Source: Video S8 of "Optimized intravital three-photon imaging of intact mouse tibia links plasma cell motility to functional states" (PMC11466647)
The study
The authors set up a three-photon microscope with a 1650 nm high-pulse-energy laser to image bone marrow in living, anaesthetised adult mice through the unthinned bone cortex of the tibia, and use it to study marrow cells over time.

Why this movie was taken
It is one of the time-lapse recordings used to track marrow B lineage cells, as a further experiment beside the main one. The mouse is a CD19:tdRFP fate-mapping reporter: B lineage cells, meaning both B cells and plasma cells, express tdRFP (magenta). The two are not separated by colour; the authors sort them by segmented cell volume (below or above 500 µm³). After a title card, a single 3D view with a grid box shows the imaged volume, 400 × 400 × 30 µm³ (518 × 518 × 11 voxels). Laser repetition rate 4 MHz; one 3D image every 120 s over 120 min, with a printed clock. The scale bar in the frame reads 50 µm (the legend says 100 µm).

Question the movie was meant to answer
How do individual B lineage cells in the marrow behave over two hours, and do they all behave alike?

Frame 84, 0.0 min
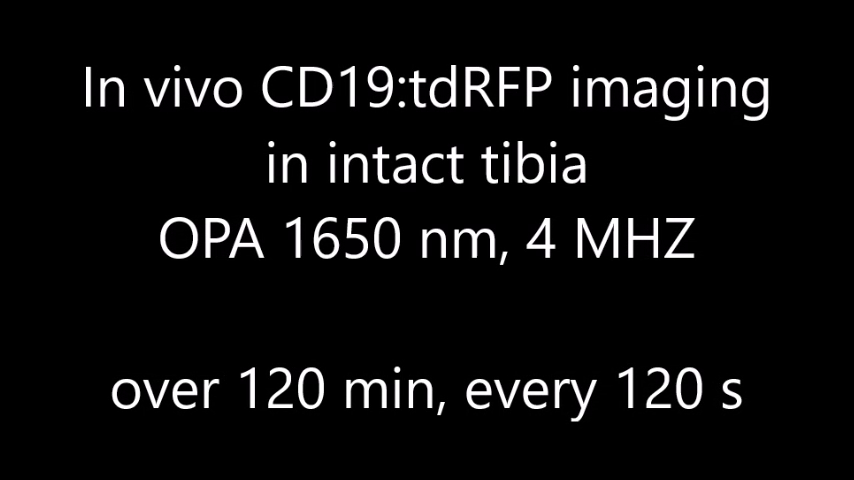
B lineage cells share the tibial marrow with stromal cells, other blood-forming cells and a dense network of thin-walled sinusoids, all enclosed by cortical bone. From other work, B cell precursors mature here against CXCL12-producing stroma, while mature B cells enter and leave through the sinusoids. Plasma cells arrive from immune responses elsewhere and can persist for months in niches where CXCL12, adhesion through VLA-4, and APRIL from neighbouring cells help retain them and keep them alive.

The reporter is a record of ancestry: once a cell has activated the CD19 locus, recombination leaves tdRFP on permanently, so plasma cells stay labelled even after CD19 itself falls. The label therefore cannot tell B cells from plasma cells, and cell volume has to stand in for identity, since plasma cells are enlarged by their secretory machinery.

The experiment asks whether these cells crawl, pause or stay anchored over two hours, and whether they differ from one another. Sampling every 120 s should follow slow crawling, but cells carried in blood would pass between images, and a 30 µm-deep volume lets migrating cells leave above or below.

This frame is only the title card, so it shows no cells and says nothing yet about the marrow's state.

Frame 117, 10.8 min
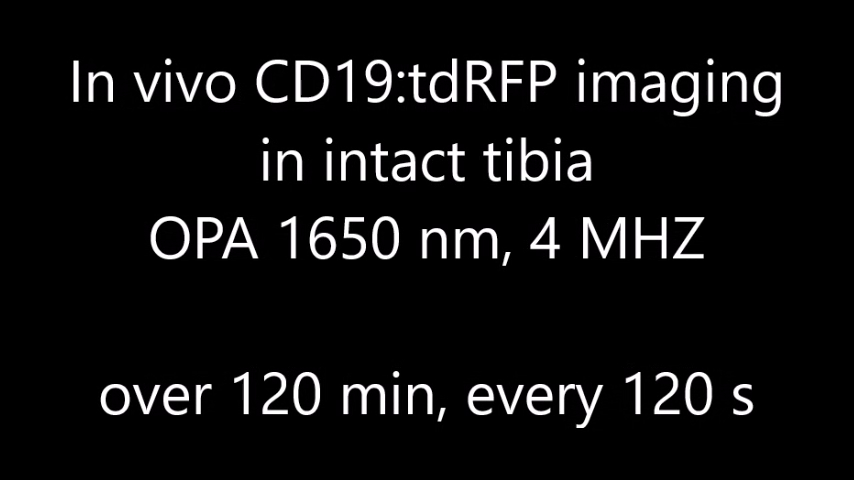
No B lineage cell has come into view yet: the movie is still on its title card, so this interval says nothing about whether cells in the marrow crawl, pause or stay put. The 10.8 min label comes from the frame number and should not be read as time that the tissue spent at rest; the recording's own printed clock will have to set the timing once the imaged volume appears.

When the cells do appear, displacement alone will not establish crawling. A living tibia can shift with breathing or slow drift, which would carry all the labelled cells together, whereas active migration should move individual cells relative to neighbours that hold their positions.

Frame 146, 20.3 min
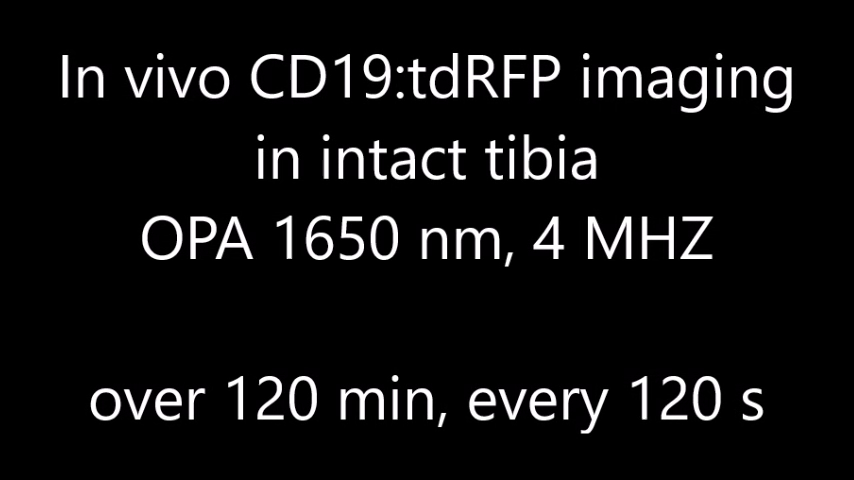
The B lineage cells are still out of view, because the title card continues through this whole interval, so nothing here bears on whether marrow B cells or plasma cells move, pause or stay anchored. No marrow time can be assigned to it either.

What the card does state, an intact tibia imaged in vivo, matters for reading the cells once they appear. With the cortex left unthinned, the marrow should keep its blood flow, its low oxygen and its chemokine gradients largely undisturbed. Thinning or opening bone can provoke local inflammation, and inflammatory signals are known from other work to lower marrow CXCL12 and mobilise B lineage cells. Any movement seen later is therefore more likely to reflect steady-state behaviour than a response to injury, although anaesthesia, surgical exposure of the bone and laser heating could still have some influence.

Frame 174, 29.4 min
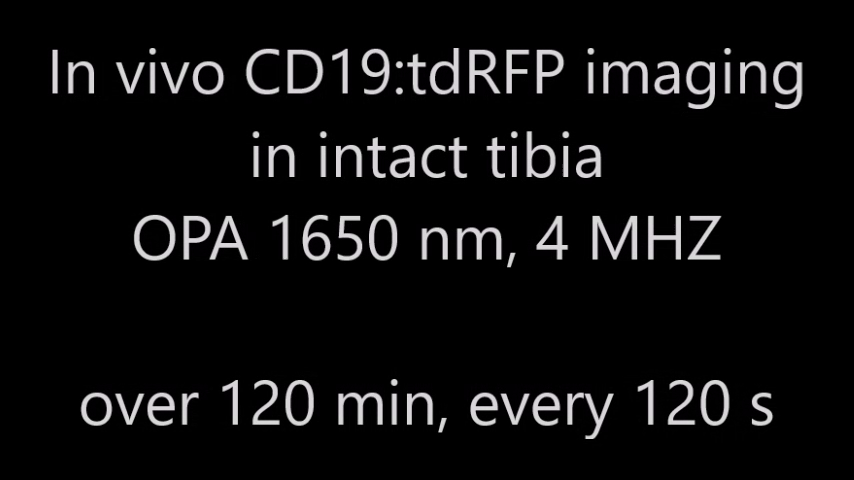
The B lineage cells remain unseen: the title card is only now starting to fade, so this interval adds no evidence about their movement, and the dimming is a video transition, not a loss of tdRFP signal.

Once the volume appears, the sampling will set which behaviours can be told apart. A lymphocyte crawling at a few micrometres per minute, a speed typical of motile B cells in other tissues, would move about one cell diameter between images and should be traceable where neighbours are sparse. A plasma cell held in its niche should stay in place for many images, perhaps changing shape or shifting slightly around its contacts. A cell present in one image and gone in the next would be ambiguous, since it could have entered a sinusoid or simply left the 30 µm depth.

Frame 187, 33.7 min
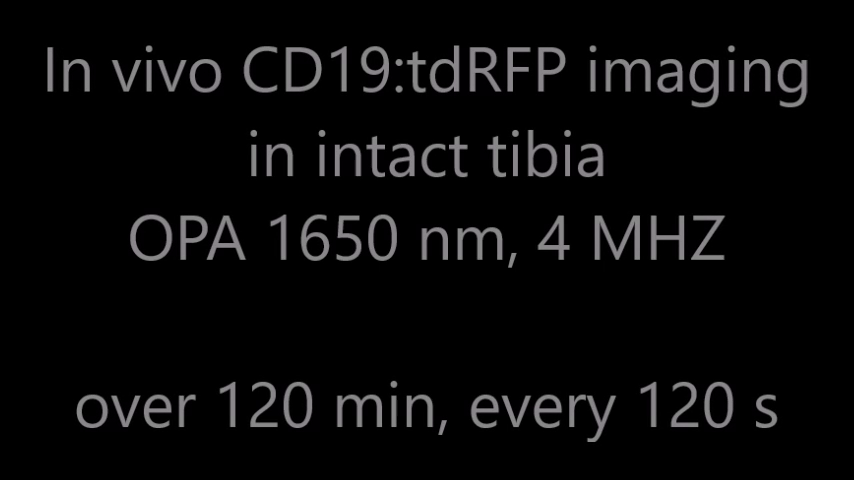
The B lineage cells are still hidden behind the fading title card, so this interval shows nothing about whether they migrate or stay anchored, and it adds no marrow time.

One point will matter when the cells appear. The 500 µm³ cut-off equals a sphere about 10 µm across, which lies between a small resting lymphocyte and a plasma cell swollen with endoplasmic reticulum. The sorting is therefore probabilistic: a large cycling B cell precursor or an activated B cell could pass as a plasma cell, and two touching B cells could be segmented as one large cell. With optical sections nearly 3 µm apart, a cell of this size spans only three or four of them, and one cut by the top or bottom of the volume would look too small. A difference in motility between the size classes would suggest, but not prove, a difference between B cells and plasma cells.

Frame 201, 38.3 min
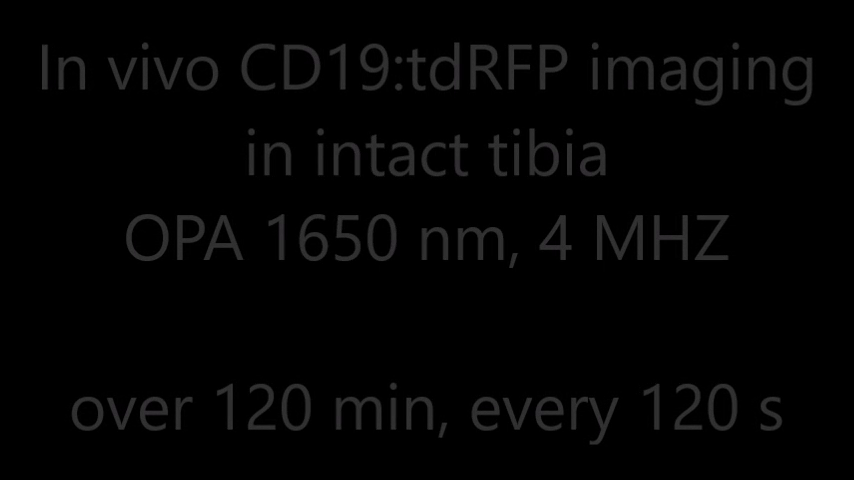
The B lineage cells are still out of view. The title card has nearly faded out without any marrow appearing, so this interval adds no evidence about migration or anchoring and no marrow time.

One limit applies to whatever comes next: tdRFP is the only label described for this movie, so the sinusoids, CXCL12-producing stroma and APRIL-supplying cells around each B lineage cell will probably be invisible. A cell that stays in place could be held in a survival niche by adhesion, or it could simply be packed among unlabelled blood-forming cells, or pausing between bouts of crawling. Likewise, a cell that moves could be crawling through the marrow tissue or along the inside of a sinusoid wall. The movie can therefore show how the cells move, but the contacts and signals behind it will have to be inferred from other work.

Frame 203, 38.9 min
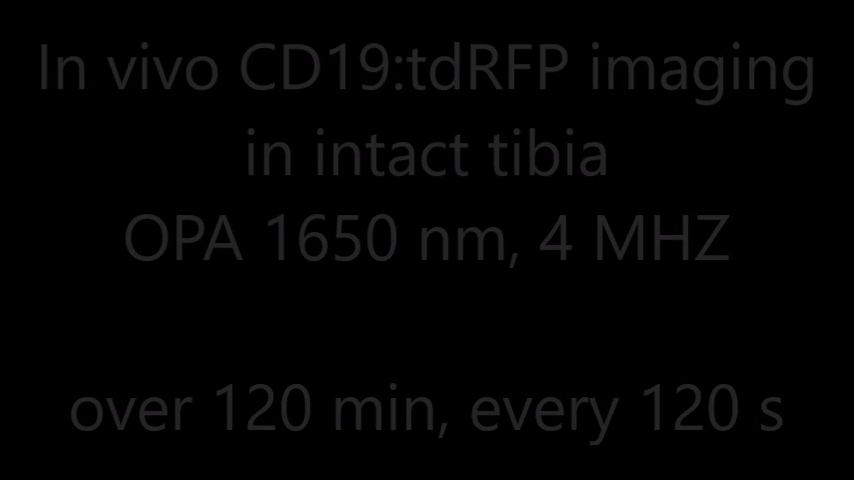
The B lineage cells are still unseen, as the last of the title card fades without any marrow showing through, so this interval tells us nothing new about whether they crawl, pause or stay anchored, and no recording time has passed in the tissue.

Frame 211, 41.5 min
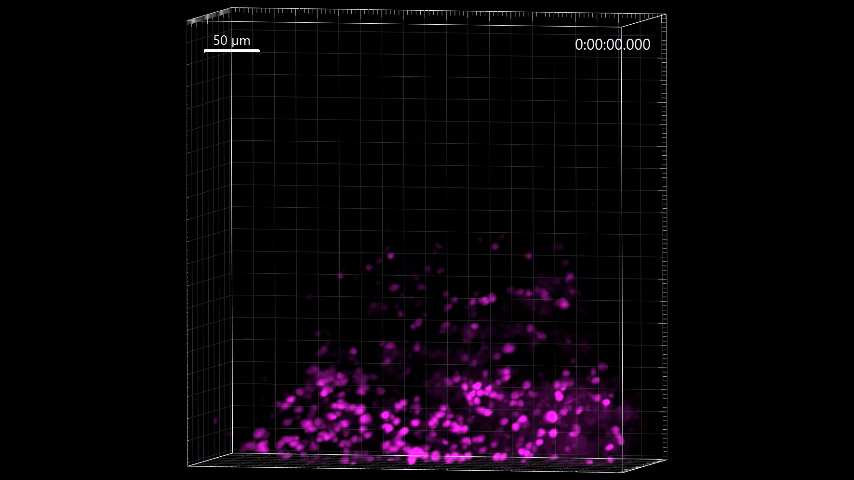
B lineage cells now come into view at the recording's time zero, packed into one side of the imaged volume and thinning to scattered, dimmer cells before giving way to an unlabelled region. That region is probably endosteal bone or marrow poor in B cells, although weaker excitation or signal collection there could also hide cells, since brightness falls along with density.

Most cells look compact and rounded, roughly 7–10 µm across, as expected for lymphocytes and their precursors. A few larger, brighter ones, including a conspicuous one in the dense zone, are plausible plasma cells, but brightness alone does not identify them. Several cells touch in small clusters, which could reflect local expansion of precursors or a shared niche, or simply overlap through the depth; segmentation might merge some of these into falsely large cells.

A single time point cannot show movement. Sparse cells near the boundary should be easiest to follow.

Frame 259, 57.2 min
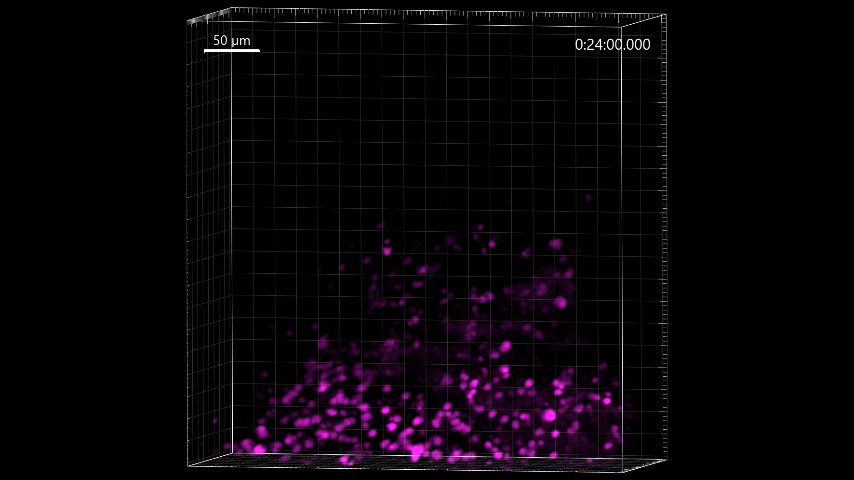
Over the first 24 minutes of recording, the B lineage cells already differ: some hold position while others rearrange around them. The large bright cell in the dense zone and a large cell near the sparse boundary shift only 2–3 µm, and nearby cells share much of that shift, so it is mostly tissue drift. These are plausible plasma cells anchored in niches, though adhesion itself is not visible.

Nearby, a tight cluster of smaller cells loosens into an open arc, its members moving by about a cell diameter or less or slipping out of depth. This fits slow, local B cell or precursor crawling, and argues against the whole cluster being a fixed adherent group.

Several dim cells appear at the sparse edge within 8 minutes, one well inside the formerly empty region. Some persist and others fade, so a small depth shift could explain them as well as migration. That empty region is therefore not all bone.

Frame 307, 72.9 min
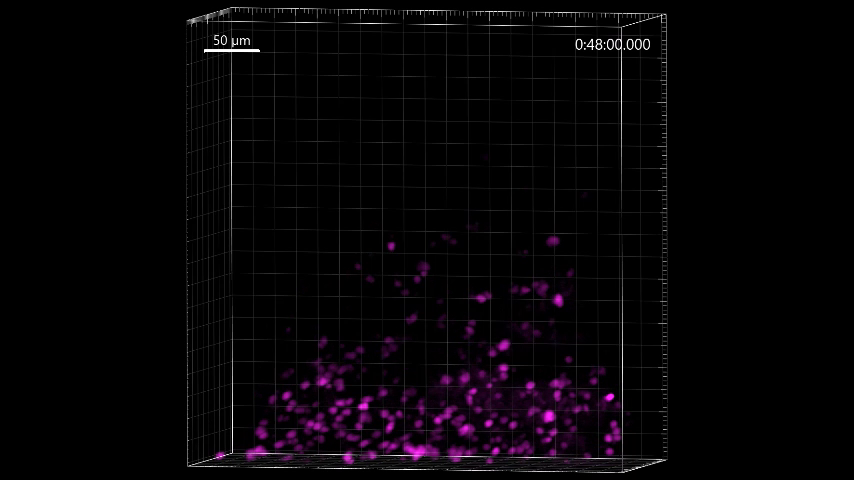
Two behaviours persist in the B lineage cells between 24 and 48 minutes: anchored large cells and restless small neighbours. The conspicuous bright cell in the dense zone moves only about a micrometre or two, and several larger cells near the sparse boundary stay within a few micrometres. With 48 minutes in place, stable niche retention is more plausible, though these cells are not proven plasma cells and some small cells also hold position.

Smaller cells in the dense zone mostly change spacing by about a cell diameter or less, so local crawling or jostling fits better than long directed travel. The open arc stays recognisable until about 44 minutes, so its earlier loosening did not continue as steady dispersal. A bright cell appears at the edge of the volume by 36 minutes and remains, having entered from the side or from another depth.

The tdRFP signal is also declining: in the dense zone it falls by about a third, and many dim sparse-zone cells fade together by 48 minutes. The remaining cells do not slide sideways, as a bulk depth shift should make them do in this slanted view, and about a fifth of followed cells brighten, including the large cell farther out. Uneven signal loss or small local changes in depth fit better than mass exit.

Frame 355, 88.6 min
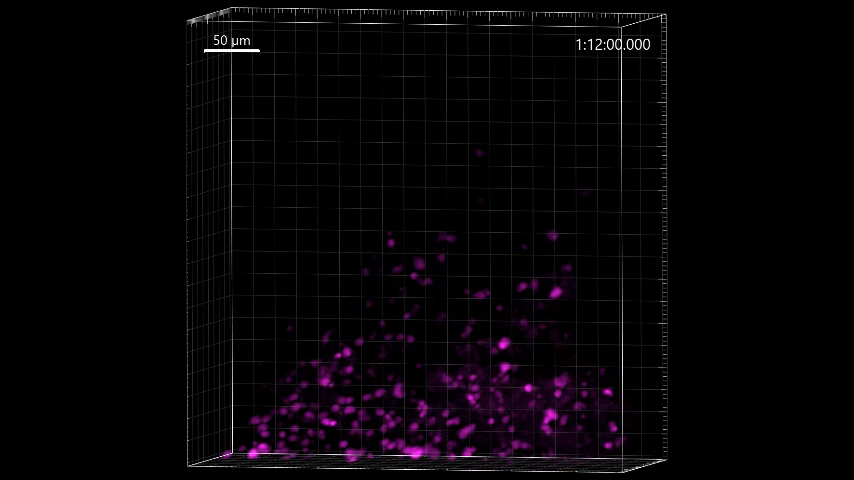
Anchoring and crawling continue side by side among the B lineage cells between 48 and 72 minutes. The paired large cells at the sparse boundary move only about a micrometre, and the conspicuous bright cell in the dense zone keeps its site. That cell dims abruptly near 60 minutes, however, and takes an irregular outline that touches smaller cells below it by 72 minutes, so overlap or a depth change now blurs its shape. The large cell farther out elongates, tilts and creeps about 6 µm relative to the pair, so it is not strictly fixed: slow crawling, or remodelling around its contacts, would both fit.

The clearest migrant lies at the edge of the dense zone: it advances by roughly 10 µm relative to its neighbours between about 52 and 66 minutes, then pauses. At under 1 µm/min, this suggests slow crawling through crowded tissue.

A small cell appears beside it by 68 minutes and another gradually emerges against a sparse-zone cell; neither is clear evidence of division, since each could have arrived from another depth. Two dim cells in the formerly empty region hold position as they brighten and dim, supporting depth or signal changes over migration there.

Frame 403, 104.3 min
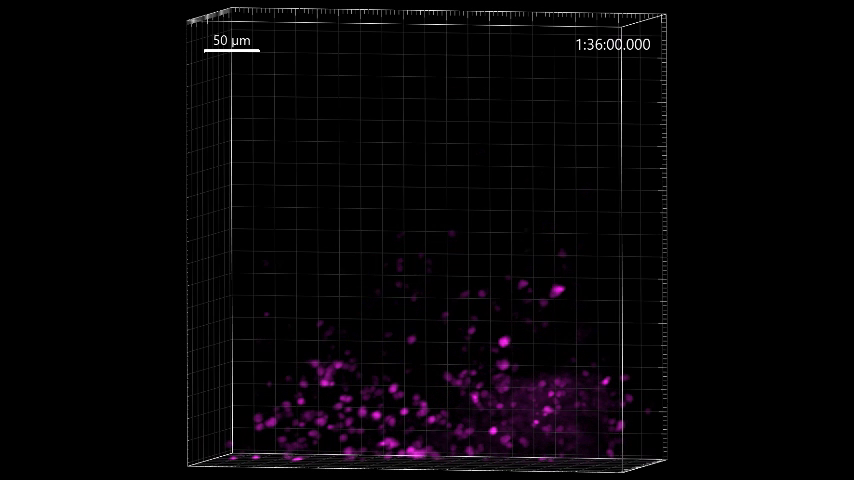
Between 72 and 96 minutes the B lineage cells show their widest contrast so far. The paired large cells at the sparse boundary hold position, and the large bright dense-zone cell, irregular and shrunken at 84 minutes, is large and rounded again by 86 at nearly the same site. Retention for over an hour and a half fits adhesion in a niche, probably by plasma cells. The large cell farther out stretches and tilts again late on.

A compact bright cell only about 5 µm across threads past that retained dense-zone cell. It appears above it by 76 minutes and lies to its other side by 96, roughly 20 µm away, or about 1 µm/min. It cannot be separated in a few images, so the path is probable and not proven. It could be a small lymphocyte crawling among unlabelled marrow cells.

Other small cells reshuffle locally, and one cluster at the edge of the dense zone becomes a looser mesh without dispersing. Another bright cell, distinct by 76 minutes, then stays put.

Two neighbouring sparse-zone cells seem to merge into one elongated shape by 92 minutes, probably by contact or overlap, then fade with many dim neighbours by 96, without coordinated travel.

Diffuse signal rises over part of the dense zone and obscures individual cells, so apparent losses there are not evidence of migration.

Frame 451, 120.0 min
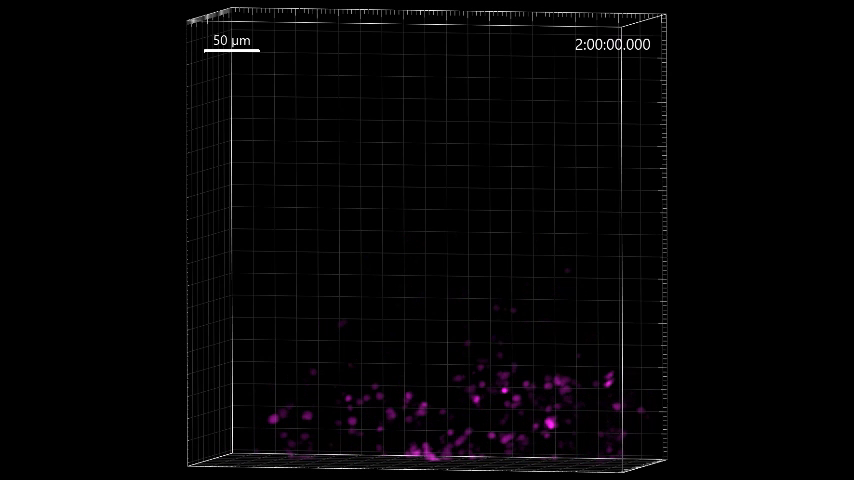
The large B lineage cells stay anchored until their tdRFP signal fails near the end, so the last losses should not be read as exit. The paired cells at the sparse boundary remain within about 2 µm until 112 minutes, then both fade by 116. Total signal drops by about two thirds between 96 and 120 minutes, taking nearly all sparse-zone cells and many others, while the dense-zone cells that remain shift less than a micrometre together. In this slanted view a bulk depth shift should also slide cells sideways, so uneven signal loss fits better, though a small tilt remains possible.

The bright dense-zone cell near the clearing haze occupies the site of the large cell conspicuous from the start. It wanders within about a cell diameter and is still bright at 120 minutes, the longest retention visible here.

The compact small cell beside it jumps about 14 µm between 96 and 100 minutes, over 3 µm/min, then lingers within about 10 µm until 114. This burst and pause is typical of a crawling lymphocyte. Another small bright cell appears only at 120, probably from another depth.

The far-out cell shrinks and enlarges before vanishing, so its earlier change of shape may partly reflect depth. Overall, behaviour is mixed: stable retention beside slow or bursting local crawling, with plasma cell identity still inferred.

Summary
The B lineage cells form a dense population on one side of the imaged marrow, thinning to scattered cells and then to a mostly unlabelled region. In other work, CXCL12-rich stroma supports B cell precursors, while adhesion and APRIL help plasma cells persist; none of these is visible here. After the title card, the printed clock runs from 0 to 120 min. From 0 to 24 min, large cells held position while a cluster of smaller cells loosened into an arc. This contrast lasted through 48 min, with small cells mostly shifting by about a cell diameter or less. Between about 52 and 66 min, one cell at the edge of the dense zone advanced roughly 10 µm relative to its neighbours, then paused. From 76 min a compact bright cell moved past the large dense-zone cell, with a burst of about 14 µm between 96 and 100 min. The paired large cells at the sparse boundary stayed in place until 112 min. The tdRFP signal rose until about 12 min, then fell to about a sixth of its starting level by 120 min, in steps and unevenly. Remaining cells did not slide sideways during the late drops, which favours signal loss over a bulk depth shift or exit from the marrow.

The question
The movie answers this partly. B lineage cells do not all behave alike: most that can be followed stay within a few micrometres or shuffle locally (median about 3 µm in 24 min), a few crawl at up to about 1 µm/min, and one probably bursts above 3 µm/min. The paired cells (0–112 min) and the conspicuous dense-zone cell, at nearly the same site from 0 to 120 min despite a dim, irregular spell at about 60–84 min, show persistence; the 52–66 min migrant and the compact cell show crawling. The movie does not establish that plasma cells stay while B cells move. Some small cells also hold position, and in other work long-lived plasma cells are sessile while some other marrow plasma cells move faster (PMC11186632). Volumes were not measured here, and crowding and signal loss limit tracking. Fast cells in blood would be missed.

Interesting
1. A compact bright cell passed close beside the retained large dense-zone cell (76–100 min), then lingered. Two neighbours in the same tissue can therefore differ sharply in motility. I am confident of the 94–100 min movement, less so that one cell made the whole path, because it was lost in a few images. Images every 30 s with plasma cell and B cell precursor markers would test who moves.

2. The small-cell cluster loosened by 24 min, and its arc then stayed recognisable until about 44 min. Precursors might rearrange within a confined niche without dispersing. My confidence is low to moderate, since fading or depth changes could mimic this. Deeper, faster, drift-corrected volumes with a precursor marker, with and without CXCR4 blockade, would help.

3. The large far-out cell elongated and tilted while creeping about 6 µm relative to the paired cells (48–72 min), and tilted again by 96 min. It could be crawling slowly or probing its contacts while adherent, but it later shrank and enlarged, so changing depth may explain part of this. My confidence is moderate for the movement and low for the cause. Finer optical sections with plasma cell and stromal reporters, plus VLA-4 blockade, would test it.

